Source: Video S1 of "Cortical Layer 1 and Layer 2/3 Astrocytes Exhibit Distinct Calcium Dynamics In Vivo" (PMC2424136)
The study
The authors use two-photon microscopy in urethane-anaesthetised Sprague-Dawley rats (4 to 6 weeks old) to record calcium in astrocytes of the primary somatosensory cortex without sensory stimulation. They compare cortical layers and brain (EEG) states, and test drugs that block neuronal firing or transmitter receptors.

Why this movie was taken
It is the example recording from layer 1, 47 µm below the pia, seen through a small cranial window; no blocking drug is mentioned for it. Green is OGB-1, a calcium dye that loads both neurons and astrocytes and brightens when calcium rises. Red is SR101, which labels astrocytes. Cells with both dyes look orange to yellow; green cells without red are presumed neurons. Single panel, one field of about 320 × 320 µm. Imaging was at 0.5 Hz for 30 min; the movie has 181 frames, about 10 s apart by the printed clock (0 to 29 min 45 s), played 60 times faster than real time. Scale bar 100 µm.

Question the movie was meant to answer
Without stimulation, does the OGB-1 signal of cells in this layer change over half an hour, and if so in which cells, when and for how long?

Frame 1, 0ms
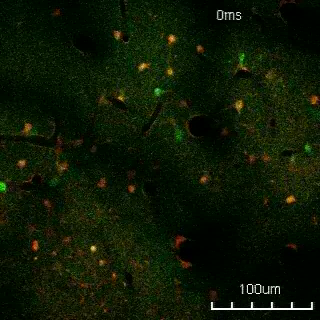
Layer 1 of the somatosensory cortex is mostly neuropil, the apical dendrites and incoming axons of cells that lie elsewhere, so cell bodies are sparse and many of them are astrocytes. Here SR101 marks a few dozen astrocyte somata scattered through the field, while only about five or six cells carry OGB-1 without SR101 and are presumably layer 1 interneurons. Blood vessels stay dark because the plasma excludes both dyes. Several astrocytes sit directly against them, and SR101 lines parts of the vessel walls, as expected of the endfeet through which astrocytes contact the vasculature.

Astrocytes do not fire action potentials. In other work, their calcium rises mainly when Gq-coupled receptors generate IP3, which releases calcium from the endoplasmic reticulum; pumps then clear it over seconds to tens of seconds. Transmitters can trigger this, but it may also arise within the astrocyte itself. With no stimulus or blocking drug, the recording asks whether such events occur spontaneously, and whether cells act alone or together.

Most astrocytes now show modest OGB-1 over their SR101, consistent with resting calcium, while a few are relatively OGB-1-rich. One frame cannot separate raised calcium from heavier dye loading, so this serves as each cell's own reference.

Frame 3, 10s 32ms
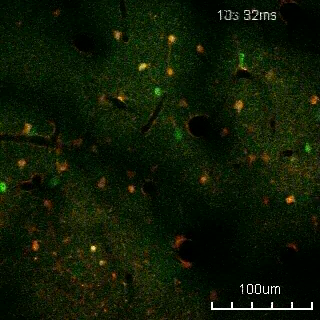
One astrocyte probably raises its calcium within these ten seconds while most others stay near rest. The soma in the upper part of the field, near a presumed interneuron, gains about a fifth in OGB-1 against about a tenth in the SR101 channel, and most other bright somata vary much less. Part of that SR101 change is expected, because some OGB-1 light leaks into the SR101 channel. A small store release confined to this cell would fit. It rests on one time point, so the cell is worth following: calcium that was really released should be cleared over the next tens of seconds.

The presumed interneurons keep a similar OGB-1 signal, but this says little about their firing. In other work, the calcium rise from a single action potential decays within about a second, so frames 10 s apart would miss most of it, whereas the slower astrocyte events should usually be caught.

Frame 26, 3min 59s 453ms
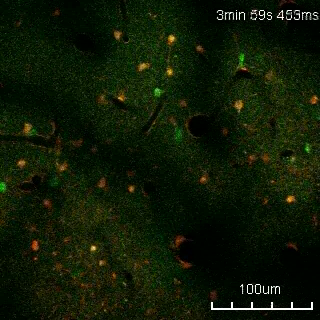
Most astrocytes stay close to resting calcium over nearly four minutes, but two give brief rises, each confined to one cell. The soma I flagged near a presumed interneuron is back at its earlier OGB-1 level within about 20 s, as expected of a small store release followed by pump clearance. A second astrocyte nearby, joined to a neighbour about 33 µm away by a thin SR101-labelled strand, gains modestly from about 2 min 20 s, reaches roughly 30% above its earlier OGB-1 at 2 min 49 s and falls back within 10 s. Its partner shows no comparable rise. The small OGB-1-rich soma in the lower part of the field barely changes, so it is probably heavily loaded or has a steadily high baseline.

A presumed interneuron cut by the field's edge changes more slowly. Its OGB-1 climbs by about a quarter near 1 min 50 s, then sinks to about a fifth below its starting level by the end. The cell keeps its outline and the astrocytes beside it stay constant, so a tissue shift is unlikely; slowly changing firing could explain it. The other presumed interneurons stay steady, and no spread between cells is seen.

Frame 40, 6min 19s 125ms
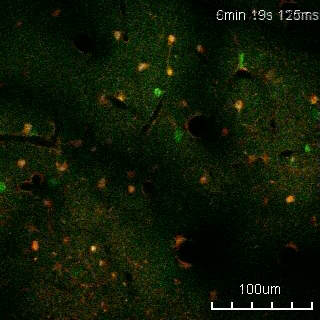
A few astrocytes now show genuine, transient calcium rises, while most stay at rest. The two upper astrocytes, about 33 µm apart and joined by a thin SR101-labelled strand, begin to rise together near 4 min 40 s, peak about a third above their earlier OGB-1 near 4 min 50 s, and fall back over roughly the next 20 s. A single astrocyte on the opposite side of the field peaks earlier, near 4 min 20 s, by a little under a fifth and at one time point only.

The SR101 channel changes by less than a tenth in these cells, which favours calcium over a focal shift. The time course fits store release followed by pump clearance. The pair rising together could reflect gap-junction coupling, shared transmitter input or coincidence; the distant cell's different timing argues against a field-wide wave. The small OGB-1-rich soma among the lower astrocytes stays steady, supporting heavy loading or a stable baseline.

The edge interneuron keeps losing OGB-1 and is about 40% below its starting level by the end. With its outline and neighbours unchanged, this is probably a slow fall in its calcium, and no astrocyte follows it.

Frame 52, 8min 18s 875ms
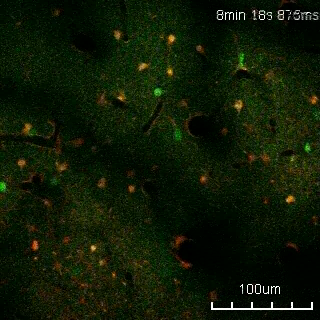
Astrocytes are mostly quiet over these two minutes. Only the upper soma of the joined pair gives another small rise, gaining about a sixth in OGB-1 near 7 min 40 s to 7 min 50 s and returning within 10 s, while its lower partner does not follow. The shared rise before did not start a spreading response that is visible here, which fits brief, local release followed by clearance. Smaller or shorter events could still be missed.

The clearest slow change is in the edge interneuron, whose OGB-1 climbs steadily from its low point, by about 40%, though it is still below its starting level at the end. The cell's outline does not move and the astrocytes and vessel walls around it keep their brightness, so more of the soma coming into view is an unlikely explanation. A slow increase in its firing could raise calcium over minutes, as could a change in how it handles calcium. The other presumed interneurons show no comparable rise, and no astrocyte brightens clearly with it, so I see no evidence of neuron-to-astrocyte signalling here.

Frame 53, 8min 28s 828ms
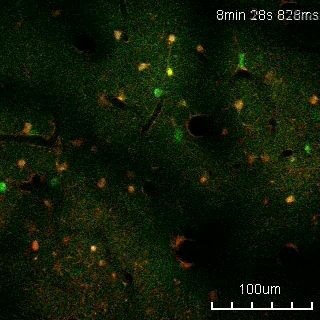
Two neighbouring astrocytes raise their calcium within the same ten-second interval, and the fine processes around them appear to join in. The lower soma of the joined pair gains about two thirds in OGB-1, the clearest rise so far. A dimmer astrocyte about 35 µm away, beside the large vessel, gains about half. The neuropil around the lower soma also brightens by about a fifth over a patch some 45 µm across that reaches the dimmer cell, while neuropil elsewhere does not change. That is a plausible size for the territory of one astrocyte, so calcium is probably rising in its fine processes, although local dendrites and axons cannot be excluded.

The SR101 channel rises much less in the lower soma, about as much as OGB-1 leakage predicts, so a focal shift does not explain it. The strand toward the upper partner also gains about 30% in OGB-1, so calcium is probably raised in this process too. The partner soma changes little, so the two need not respond as a unit.

Store release in both cells is likely. A shared transmitter signal, coupling or coincidence could explain the timing, and 10 s sampling cannot tell which rose first. The presumed interneuron nearby does not brighten, though brief firing would be missed.

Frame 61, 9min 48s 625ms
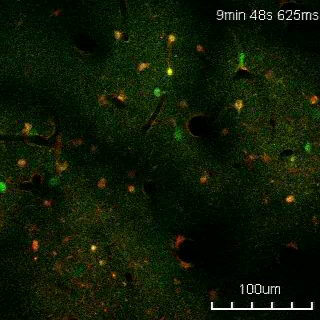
The astrocytes that rose together recover at different rates, and their neighbours now respond. The lower soma of the joined pair stays 50 to 65% above its earlier OGB-1 for the whole 80 s, whereas the dimmer astrocyte near the large vessel declines gradually, is still about a third up at 9 min 18 s and nears rest by 9 min 38 s. The neuropil patch around them stays raised for about as long as the dimmer cell. A somatic plateau this long suggests continuing or repeated store release, perhaps sustained by calcium entry, rather than one pulse followed by clearance.

At 9 min 8 s three more astrocytes rise in the same ten-second step: the upper partner by about a third, the soma near the presumed interneuron by about a quarter, and one beside a vessel on the other side of the pair by nearly a third. All lie within about 40 µm of the lower soma, and they fade over the next 20 to 30 s. Their shared timing, about 40 s after the first rise, suggests a common local signal. In other work astrocyte waves usually cover such a distance in seconds, so simple wave spread is less likely than a delayed transmitter or coupling effect. Most distant astrocytes stay near rest, and the other presumed interneurons show no matching sustained rise, so the activity remains local.

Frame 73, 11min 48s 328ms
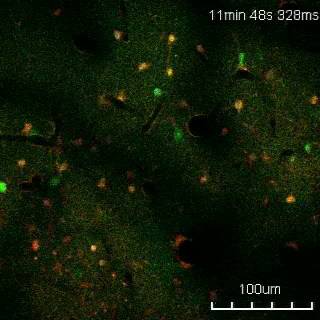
The lower soma of the joined astrocyte pair ends its plateau and then briefly rises again. Its OGB-1 stays about half above the level before its rise until about 10 min 40 s, drops to about 15 to 20% above it near 11 min, climbs back to about 45% at 11 min 28 s, and is again down to about 20% from 11 min 38 s. The elevation has lasted about three minutes in all. In anaesthetised rat cortex, other work found astrocyte calcium plateaus averaging about 160 s alongside spikes of about 25 s [PMC387267]. The late rebound favours repeated store release over one slowly cleared pulse, and the strand toward the partner brightens with it. The partner itself shows no clear transient, so prolonged elevation in one cell does not force a matching response in the other.

The astrocyte on the opposite side of the field that rose near 4 min 20 s gives another small, single-point rise near 11 min 18 s. The lower group stays near its earlier balance, with no spreading wave.

The edge interneuron raises its OGB-1 by more than a third in the last 40 s, again without a change in outline, so its calcium is probably rising. No astrocyte near it follows.

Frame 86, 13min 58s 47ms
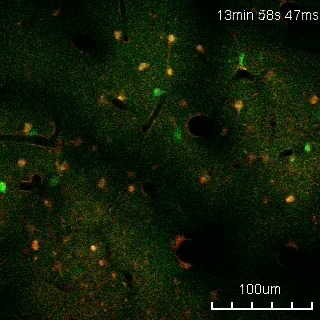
The lower soma of the joined astrocyte pair completes its recovery. From about 12 min its OGB-1 is within about a tenth of the level before its rise and shows no new surge, so pumps cleared the cytosol within about half a minute of its last peak. The upper partner then fires alone: at 13 min 28 s it gains about a third in OGB-1, while its SR101 channel changes by less than a tenth, and most of the gain is gone 10 s later. A short store release followed by quick clearance would explain this, and the quiet lower soma shows that the strand does not force a matching response.

Elsewhere, astrocytes vary only within their usual fluctuation, and nothing suggests a shared wave. The lower group, including the steadily OGB-1-rich soma, holds its balance.

The edge interneuron stays bright at first and then settles only slightly, so its raised calcium lasts for minutes. Another presumed interneuron, near the small vessel at the opposite edge, is about a fifth brighter in the last frame alone, too briefly to separate firing from noise or focus. No astrocyte responds clearly with either.

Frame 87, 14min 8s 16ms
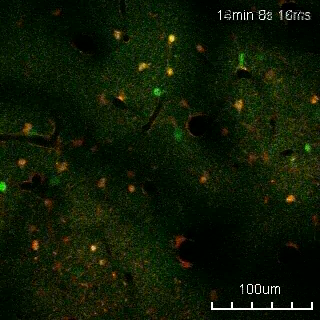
The upper soma of the joined astrocyte pair probably raises its calcium again in this ten-second step, gaining about a fifth in OGB-1. It is a smaller rise than the one 40 s earlier. A second, weaker release before the stores have fully refilled would fit. Its lower partner, which has recovered from its long plateau, does not rise with it, again suggesting that the two are regulated separately.

The other astrocytes hold their balance of the two dyes. In the lower group, neither the steadily OGB-1-rich soma nor the small soma about 16 µm from it changes beyond its usual fluctuation, so I see no distant partner for this event.

Some faint SR101 structures and vessel walls appear or fade, so focus may flicker slightly. With only one frame, the rise stays provisional until it continues or recovers. The presumed interneurons show no matching rise.

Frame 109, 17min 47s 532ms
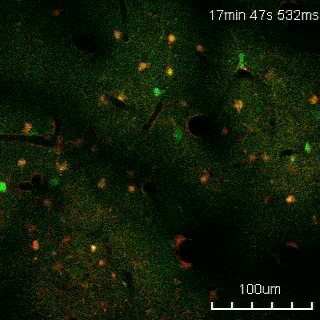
The upper soma of the joined astrocyte pair fires a larger and longer calcium event, then recovers. The small rise of 14 min 8 s is gone within 10 s. At 15 min 18 s the soma's OGB-1 jumps about 65% above rest; it stays 35 to 55% up until about 16 min 30 s and is back near rest by about 16 min 55 s. The neuropil around it also brightens by about an eighth in the first 30 s, so its fine processes probably take part at the start. Continuing or repeated release would hold calcium up for over a minute, and the return within about 30 s suggests that pumps clear it quickly once release stops. The same cell can therefore produce both short transients and minute-long elevations.

Its lower partner stays near its earlier level without a matching peak, although the strand between them brightens at the onset. This reverses their roles in the earlier plateau and again suggests separate regulation. Astrocytes in the lower group show only minor fluctuations.

The edge interneuron, which had settled lower, regains about a quarter of its OGB-1 in the last minute, well after the astrocyte event. It gives no sign of having triggered it.

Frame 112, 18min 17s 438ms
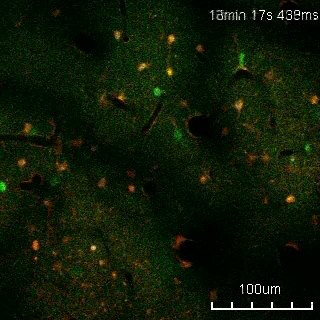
Astrocytes stay near rest over these 30 s, so the upper soma's minute-long event has not been followed by a shared response. That soma holds its resting OGB-1, and its lower partner keeps its earlier balance. In the lower group, the steadily OGB-1-rich soma varies only by a few percent, which still fits heavy loading or a stable baseline. Quiet stretches like this are expected if each release empties the store partly and must be followed by refilling, though the movie cannot show store content.

The edge interneuron loses about 15% of its OGB-1 between 17 min 57 s and 18 min 7 s, without any change in its outline, so its calcium is probably falling from its recent high level. The presumed interneuron near the small vessel at the opposite edge drops back from a one-frame brightening at the start. Its SR101 channel falls with it, so focus may contribute. No astrocyte responds clearly with either cell.

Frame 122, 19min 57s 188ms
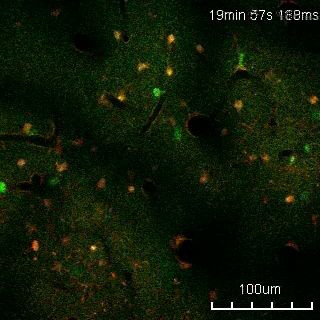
One astrocyte gives the strongest event seen in it so far. The soma near the presumed interneuron, which rose briefly at the start and again near 9 min 8 s, gains about 40% in OGB-1 at 18 min 57 s and is nearly back at rest 20 s later. The SR101 channel rises only by about what OGB-1 leakage would give. Neither the joined pair, some 30 to 40 µm away, nor the surrounding neuropil rises with it, so this looks like store release confined to one soma and cleared quickly by pumps.

From about 19 min 40 s the tissue shifts in focus. Several astrocytes lose both dyes together, while others gain both, including the soma beside a small vessel about 55 µm from the lower soma of the joined pair. Because its SR101 rises in step with its OGB-1, that gain does not report calcium. The joined pair shows no new surge, and the steadily OGB-1-rich soma in the lower group starts to lose both dyes, again from movement.

The small OGB-1-bearing cell beside the vessel at the edge opposite the bright edge interneuron also looks brighter. Faint profiles appear elsewhere at the same time, so a focal shift is the likelier cause than neuronal activation.

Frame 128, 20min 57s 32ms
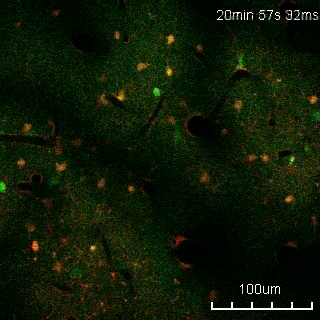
The tissue moves further out of its earlier focal plane during this minute, and no astrocyte shows a calcium event that can be told apart from it. Many astrocytes lose both dyes together, some by about a quarter, while others, including the soma beside the small vessel, gain both by about a sixth. A calcium rise would change OGB-1 far more than SR101, and in these cells the balance of the two stays the same. The whole field moves sideways by about half a micrometre over the same time. Breathing, swelling or slow brain movement could cause this, and the movie does not say which.

The joined pair shows no new surge: the upper soma holds its level and the lower one gains slightly in both dyes.

Several presumed interneurons look fainter or smaller by the end, including the one between the joined pair and the large vessel, which loses about a quarter of its OGB-1. A dark vessel segment becomes visible near that large vessel at the same time. The fading therefore belongs to the same movement and is not a shared fall in neuronal calcium.

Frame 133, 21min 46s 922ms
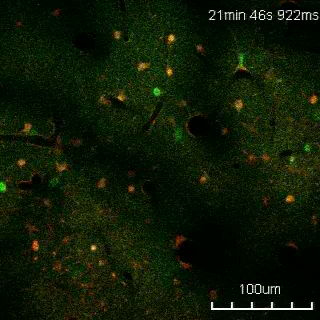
The tissue settles back toward its earlier focal plane, and astrocyte calcium shows no new large release and no spread between cells. Astrocytes that had dimmed regain both dyes from about 21 min 30 s, and those that had brightened, including the soma beside the small vessel, lose both. The balance of OGB-1 to SR101 in that soma is about the same before, during and after the shift, so its apparent rise and fall report movement and not calcium. The joined pair also keeps its balance within the usual fluctuation.

Several presumed interneurons regain sharper, stronger OGB-1 profiles as the vessel outlines return. One shows a ring around a dimmer centre, probably cytoplasm around its nucleus. Their return supports reading the earlier fading as movement, not a fall in neuronal calcium. The lower-group OGB-1-rich soma dims and recovers with the shift, so its baseline still looks stable.

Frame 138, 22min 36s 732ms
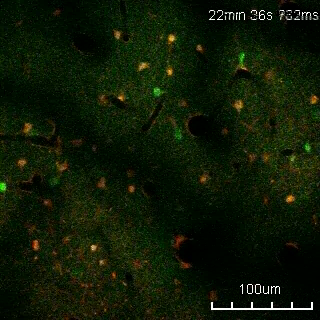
Astrocyte calcium changes little over these 50 s, and no large release begins. The upper soma of the joined pair gains about a sixth in OGB-1 near 22 min 10 s and falls back by 22 min 36 s, while its lower partner does not follow. Its SR101 rises a little as well while the tissue is still settling, so a small calcium transient is possible but not certain. The soma beside the small vessel returns to the dye balance and brightness it had before the shift, and its neighbour across the vessel stays quiet.

The strand between the two joined somata becomes clearer from about 22 min 17 s, when neither soma is rising, so its visibility alone is not evidence of a signal passing along it.

The presumed interneuron near the pair loses its ring-like look, and the small OGB-1-bearing cell beside the vessel on the opposite side of the field from the edge interneuron fades while its vessel changes outline. A slight focal shift explains both better than neuronal calcium changes.

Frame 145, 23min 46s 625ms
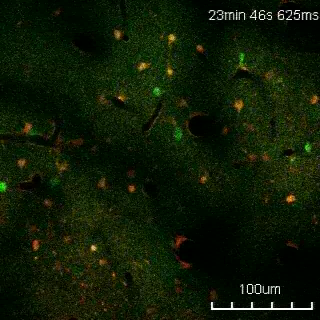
Two further astrocytes release calcium at different moments while the rest stay near their previous levels. At 22 min 46 s the soma near the presumed interneuron gains about a fifth in OGB-1 and fades over the next 20 s, with a weaker rise of about a tenth in the upper soma of the joined pair, some 40 µm away. The soma beside the small vessel then gains about a third at 23 min 6 s. It is still slightly raised at 23 min 26 s and is back at its earlier level 10 s later. Its SR101 does not rise, which separates this event from the earlier focal shift, when both dyes rose together. Each rise lasted well under a minute, as expected of one store release that pumps soon cleared. The neighbour of the vessel-side soma, across the vessel, does not follow.

The lower soma of the joined pair shows no surge, although the strand stays visible. An astrocyte beside the long vessel near the edge interneuron looks more SR101-dominated at the end, but the change is close to its usual fluctuation, so a fall in calcium is only tentative. The presumed interneurons show no sustained matching rise; the ring-like look near the pair comes and goes with focus.

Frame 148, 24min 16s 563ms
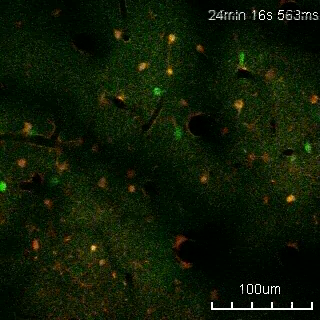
Astrocyte calcium stays close to its previous level over these 30 s, with no large release and no spread between cells. The soma beside the small vessel does not rise again after its brief event, and its neighbour across the vessel stays SR101-dominated. Both somata of the joined pair keep their earlier balance while the strand between them stays visible, again without a matching surge.

The astrocyte beside the long vessel near the edge interneuron regains OGB-1 within about 10 s, so the fall I called tentative was not a lasting calcium decline. A small OGB-1 profile also appears next to it at the end as the vessel's outline changes, so slight refocusing probably contributes and I would not call this a new release.

The edge interneuron keeps its strong OGB-1, and the other presumed interneurons show no sustained change. Quiet intervals like this suggest that these slow astrocyte events are intermittent and do not readily recruit neighbouring cells.

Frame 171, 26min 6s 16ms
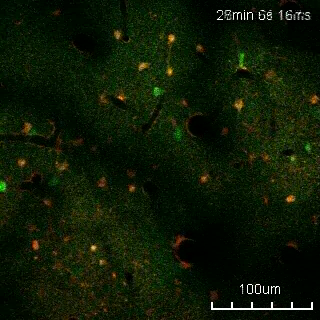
The upper soma of the joined astrocyte pair releases calcium again, in its most abrupt event so far. By the printed clock, which reads 28 min 6 s at the end, it is at rest at 26 min 36 s, about 65% up in OGB-1 at 26 min 46 s, about a fifth up 10 s later, and back at rest by 27 min 6 s. The whole rise and clearance take about 30 s at most, whereas its event near 15 min stayed high for over a minute. The neuropil around it brightens as well, by about a fifth over a patch some 30 µm across that extends away from its partner, so the release probably fills its nearby processes. A large, synchronous opening of store channels followed by efficient pumping would explain this, but the trigger is not visible. Its lower partner keeps its level, again arguing against obligatory coupling.

A different astrocyte, on the far side of the large vessel, is active earlier. From 25 min 6 s to 25 min 36 s it is 30 to 45% up in OGB-1, then returns toward rest, while an SR101-labelled neighbour only about 14 µm away does not follow. The soma beside the small vessel shows no new rise, and the presumed interneurons show no matching sustained change, although brief firing would be missed.

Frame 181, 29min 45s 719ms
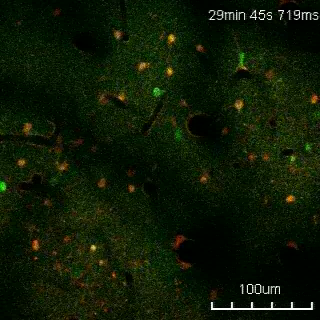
Astrocytes finish the recording near rest, with no large calcium release or spread in the last 100 s of the printed clock. After its abrupt event, the upper soma of the joined pair stays within a few percent of its resting OGB-1, and its lower partner holds its level; the strand fades at the end without either soma losing OGB-1. A dim astrocyte near the long vessel brightens by about a third in one frame at 29 min 35 s, too briefly to judge. A faint presumed interneuron near the edge cell fades as vessel outlines change, so a focal shift is likely.

Over the half hour, then, unstimulated layer 1 astrocytes do change their calcium. The clear events are concentrated in a handful of cells, mostly around the joined pair, and recur irregularly. Most last about 10 to 40 s, while two last well over a minute and about three minutes. Several neighbours can rise within a minute of each other, but most events stay within one cell. The presumed interneurons show no matching rises, although the edge cell's OGB-1 swings slowly over minutes. This sampling misses brief firing, so the movie cannot tell whether neurons trigger the astrocyte events or astrocytes generate them themselves.

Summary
Layer 1 is mostly neuropil, with scattered SR101-labelled astrocytes, some against vessels, and a few presumed interneurons. Most astrocytes stayed near resting calcium, while about seven showed clear intermittent rises, probably store release followed by pump clearance.

The two strand-joined upper somata rose together near 4 min 50 s. At 8 min 28 s the lower one jumped by about two thirds, together with a dimmer neighbour and a neuropil patch about 45 µm across. It stayed high until about 10 min 40 s, rebounded at 11 min 28 s and was near rest by 12 min. At 9 min 8 s three nearby astrocytes rose together. The upper soma also rose near 2 min 49 s, 13 min 28 s, from 15 min 18 s to about 16 min 40 s, and abruptly at 26 min 46 s. A soma near a presumed interneuron rose at 10 s, 9 min 8 s, 18 min 57 s and 22 min 46 s, one beside a small vessel at 23 min 6 s, and one beyond the large vessel from 25 min 6 s to 25 min 36 s. Between about 19 min 40 s and 22 min the tissue shifted in focus and both dyes changed together. No wave crossed the field.

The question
Yes: without stimulation, the OGB-1 signal changes, mainly in a few astrocytes clustered around the joined pair. Most events last about 10 to 40 s; one lasts about 90 s and one about three minutes. This matches the short spikes and long plateaus reported in astrocytes of anaesthetised rats [PMC387267]. The lower soma shows it best: about 100 units of OGB-1 brightness before, 164 at 8 min 28 s, near 150 two minutes later and about 105 after 12 min. Its SR101 channel rises about 15%, roughly what OGB-1 leakage predicts. The occurrence of spontaneous events is clear. Their number and shortest durations are only partly answered, because one-frame rises near the noise cannot be confirmed at 10 s spacing. One presumed interneuron at the field's edge changed slowly over minutes, high near 1 min 50 s and 12 min and low near 6 min 20 s, without matching astrocyte events. The other presumed interneurons showed no sustained rise, but brief firing would be missed, so the trigger remains unknown.

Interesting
1. At 8 min 28 s two astrocytes rise, and about 40 s later three more within about 40 µm rise in one step. A common local signal or delayed coupling may recruit neighbours. Confidence is moderate that the timing is not chance, since it happened once, and low for the mechanism; at other times the same cells act alone. Faster imaging with gap-junction, purinergic or firing block would test it.

2. Some events include the surrounding neuropil (8 min 28 s, 26 min 46 s), while another at 18 min 57 s is confined to the soma. Events that begin in, or reach, the fine processes may be the larger ones. Confidence is moderate that the patches are astrocyte processes. An indicator expressed only in astrocytes would exclude dendrites and axons, and IP3-receptor block would test the need for store release.

3. The edge interneuron's OGB-1 swings about twofold over minutes, while its outline and the astrocytes beside it stay constant. Slow changes in firing or calcium handling could cause it; a small depth shift of this one cell is less likely but possible, because it is cut by the edge. Confidence is low to moderate. Centring the cell and recording its spikes, together with EEG, would test it.

